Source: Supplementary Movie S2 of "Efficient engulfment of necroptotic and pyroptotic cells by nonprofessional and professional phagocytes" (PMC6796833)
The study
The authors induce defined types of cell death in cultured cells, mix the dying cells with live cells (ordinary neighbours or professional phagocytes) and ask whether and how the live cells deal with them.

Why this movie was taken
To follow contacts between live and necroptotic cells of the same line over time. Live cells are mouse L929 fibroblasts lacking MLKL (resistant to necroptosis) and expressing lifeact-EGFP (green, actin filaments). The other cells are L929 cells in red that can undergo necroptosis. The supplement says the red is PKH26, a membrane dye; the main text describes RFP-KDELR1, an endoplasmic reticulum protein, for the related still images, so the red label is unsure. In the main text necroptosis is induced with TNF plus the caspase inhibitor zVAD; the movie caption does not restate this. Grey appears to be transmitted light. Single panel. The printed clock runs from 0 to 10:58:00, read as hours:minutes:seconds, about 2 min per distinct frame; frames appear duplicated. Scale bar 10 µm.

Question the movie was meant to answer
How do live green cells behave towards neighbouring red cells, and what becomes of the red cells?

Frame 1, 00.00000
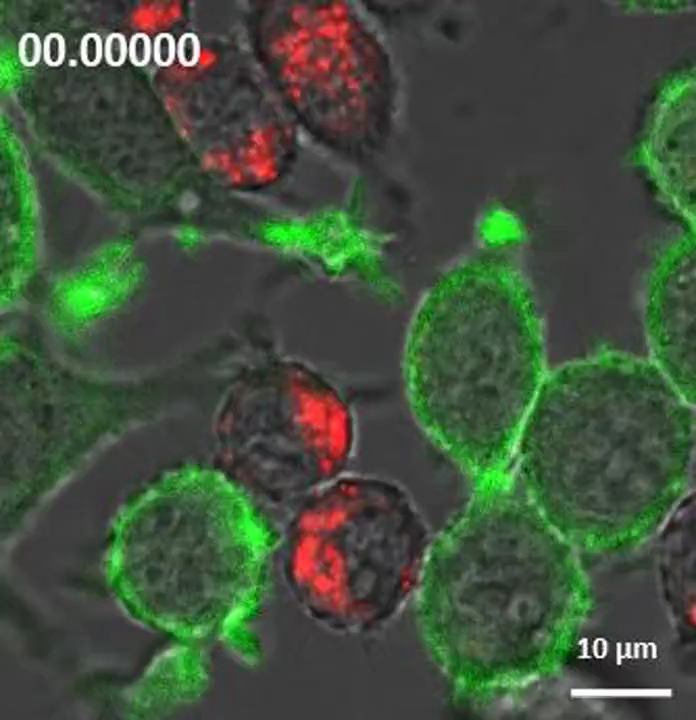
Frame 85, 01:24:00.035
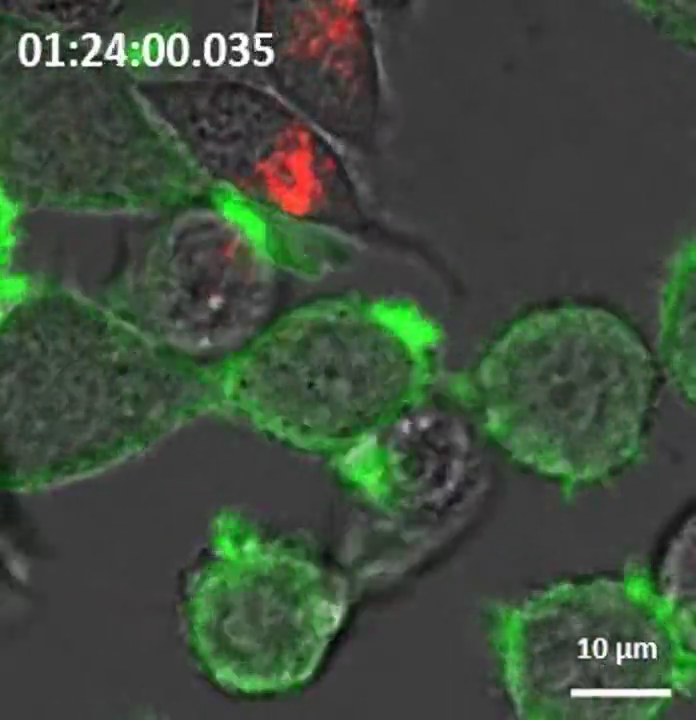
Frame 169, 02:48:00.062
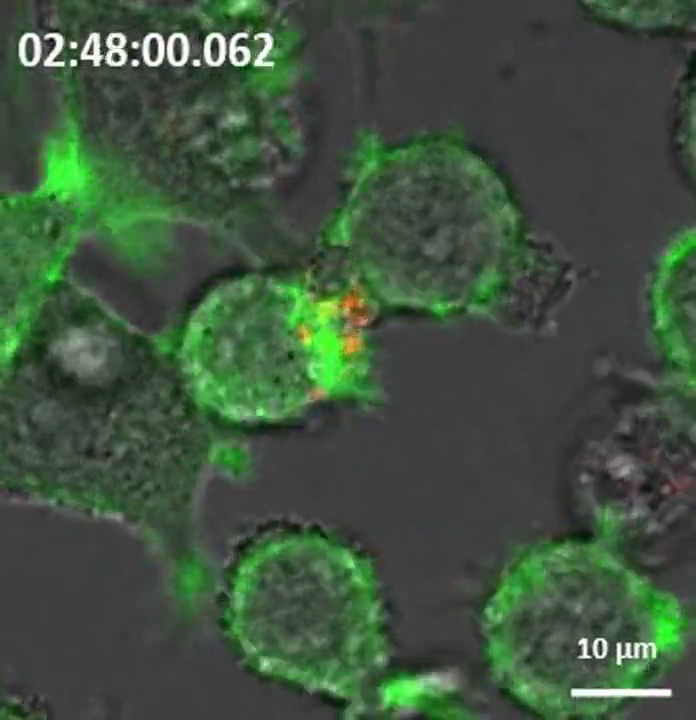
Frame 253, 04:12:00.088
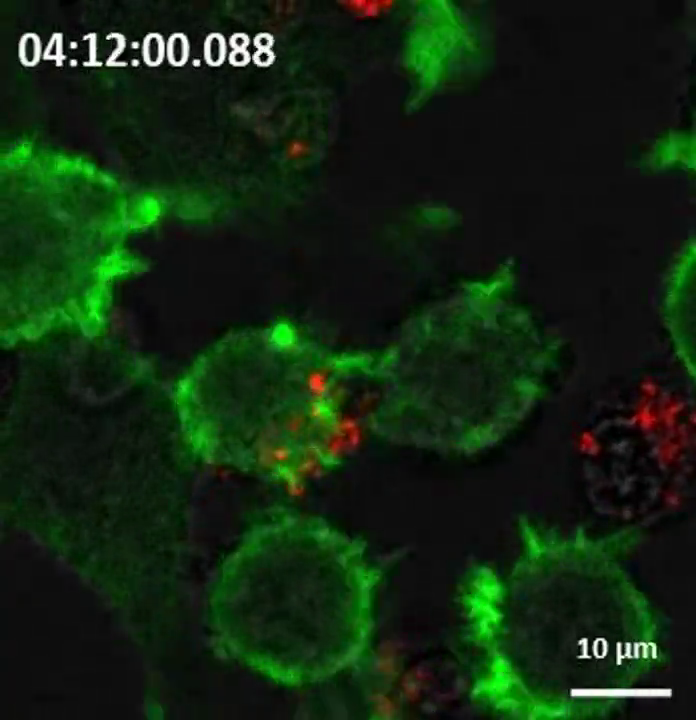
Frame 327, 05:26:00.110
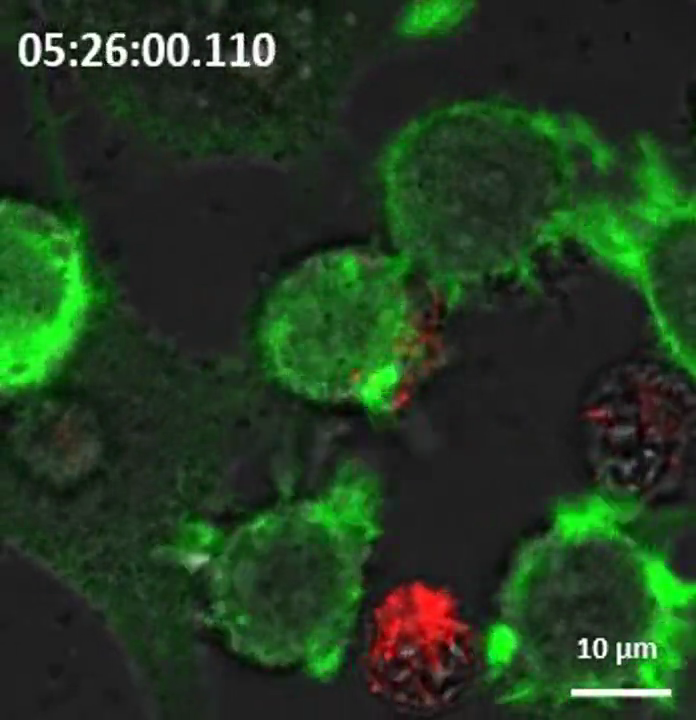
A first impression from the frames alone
Two live cells stretch a fresh corpse into a folded sac. Seen: actin of two neighbours holds opposite sides of a round corpse at 1:16. By 1:24 a pale membrane-like sheet runs from a dark granular remnant to the lower cell, and at 1:34 a folded sac remains attached to one actin knob. Inference: opposing traction opens or tears the corpse, so non-professional neighbours may process necroptotic cells mechanically before any uptake. A focus change hides the exact moment.

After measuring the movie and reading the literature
Pale sac may be a live-cell ruffle
One dead cell held by live neighbours seems to be pulled into a pale folded sac, but this look lasts only while the microscope is off its earlier plane and resembles ruffles that a live cell later puts into empty space; no tearing is shown at this point, and the later ripping apart is already described by the authors.

The decisive tests cannot be run here: there is no membrane label, no z-stack and no measure of force. What follows concerns one corpse in one movie.

The first reader saw live cells hold a corpse from two sides, a pale membrane stretch towards the lower one, and a folded sac remain. The shapes are there. Two green cells touch the round corpse by frames 77-81, a pale sheet reaches the lower cell at 83-89, its stub separates at 91, and a folded body lies under the upper cell at 95.

Their meaning is doubtful. Between 81 and 83 the whole field changes plane: strong green falls by almost half, red vanishes from the corpse but not elsewhere, and the lower live cell's section narrows from 20.0 to about 17.4 um. Both recover by 95-99. The sac is seen only in this window, and the pear shape just before it is mostly a live cell's green pocket.

Live cells make lookalikes. In two later episodes the same lower cell puts pale, nearly uncoloured protrusions into empty space: strands at 111-113 and a folded sheet at 375-381. The sheet's green excess (9-14) matches parts of the disputed one (7-14), although other parts are at 2-4. I therefore favour live-cell membrane plus a plane change, at about 55%.

Some evidence goes the other way. The corpse's granular core moves towards the upper cell, so some pulling is likely. By 97-99 the corpse is rounded with its red patch, but about 12-13 um wide against 14-14.5 before. Plane, shrinkage and loss of material cannot be separated, so tearing is unsupported rather than excluded (about 8%). Reversible stretching remains possible (about 22%). One edge corpse looks drawn out and then rounds up, with one visible anchor. One out-of-plane corpse is a smooth dome, and one corpse touched by two cells stays round. In Movie S1, sampled coarsely, no sac was seen.

Sharing of material is visible later, between the central and right-hand cells, with red bits between them until they part near 559-583. The authors already state that two live cells ripped a necroptotic cell apart in this movie. Their inhibitor figure shows uptake needs actin filaments but is not lowered by ROCK inhibition in the necroptotic assays; it does not test ripping. Two macrophages deforming one target is also known. The broad idea is reported, and the specific detail is unproved.

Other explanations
A. Reversible stretching of the corpse or its loosened membrane between cells, about 22%. For: contacts on two sides, displaced core, stub separating at 91-93, one edge corpse that looks drawn out then rounds up. Against: elongation free of live-cell actin appears only in the shifted plane; the edge corpse shows one visible anchor, not two. 
B. Bleb or necrotic balloon of the corpse at another plane, about 13%. For: ballooning is known in necroptosis (abstract). Against: 1 other out-of-plane corpse at the same time is a smooth dome without folds. 
C. Tearing or opening with loss of material at 83-95, about 8%. For: width about 2 um less afterwards. Against: rounded corpse with red patch at 97-103; no piece is shown to stay on the lower cell. 
Remainder: unknown.

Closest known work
Nearest: PMC6796833 (opened, read through): same movie, same claim of two live cells ripping one corpse. Nothing established is left as new; only the unproved possibility of reversible stretching before loss of material. PMC8585483 (passages): two macrophages deforming one gel particle and, citing Swanson 1999, red cells squeezed into multilobed shapes by two macrophages; the same conflict, but professional phagocytes and antibody-coated targets. PMC13522565 (passages): zebrafish epithelium clears large and fragmented apoptotic targets; not necroptotic, no two-cell tearing in the passages read. PMC3312890 (passages): astrocytes engulf whole corpses; no tearing in the passages read.

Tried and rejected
Lateral drift as cause: rejected, at most about 0.2 px. Pure blur as whole cause: unlikely, 1 of 1 comparison corpse blurs to a smooth dome. Automated corpse size as proof of stretch: rejected, mixed masks. Red loss as leakage: rejected, red returns at 97-99. My first wording that the corpse ends 'whole' is withdrawn: it is rounded but about 2 um narrower. Contact with two cells as sufficient for tearing: not supported, 1 later corpse touched by two cells around 405-463 stays round.

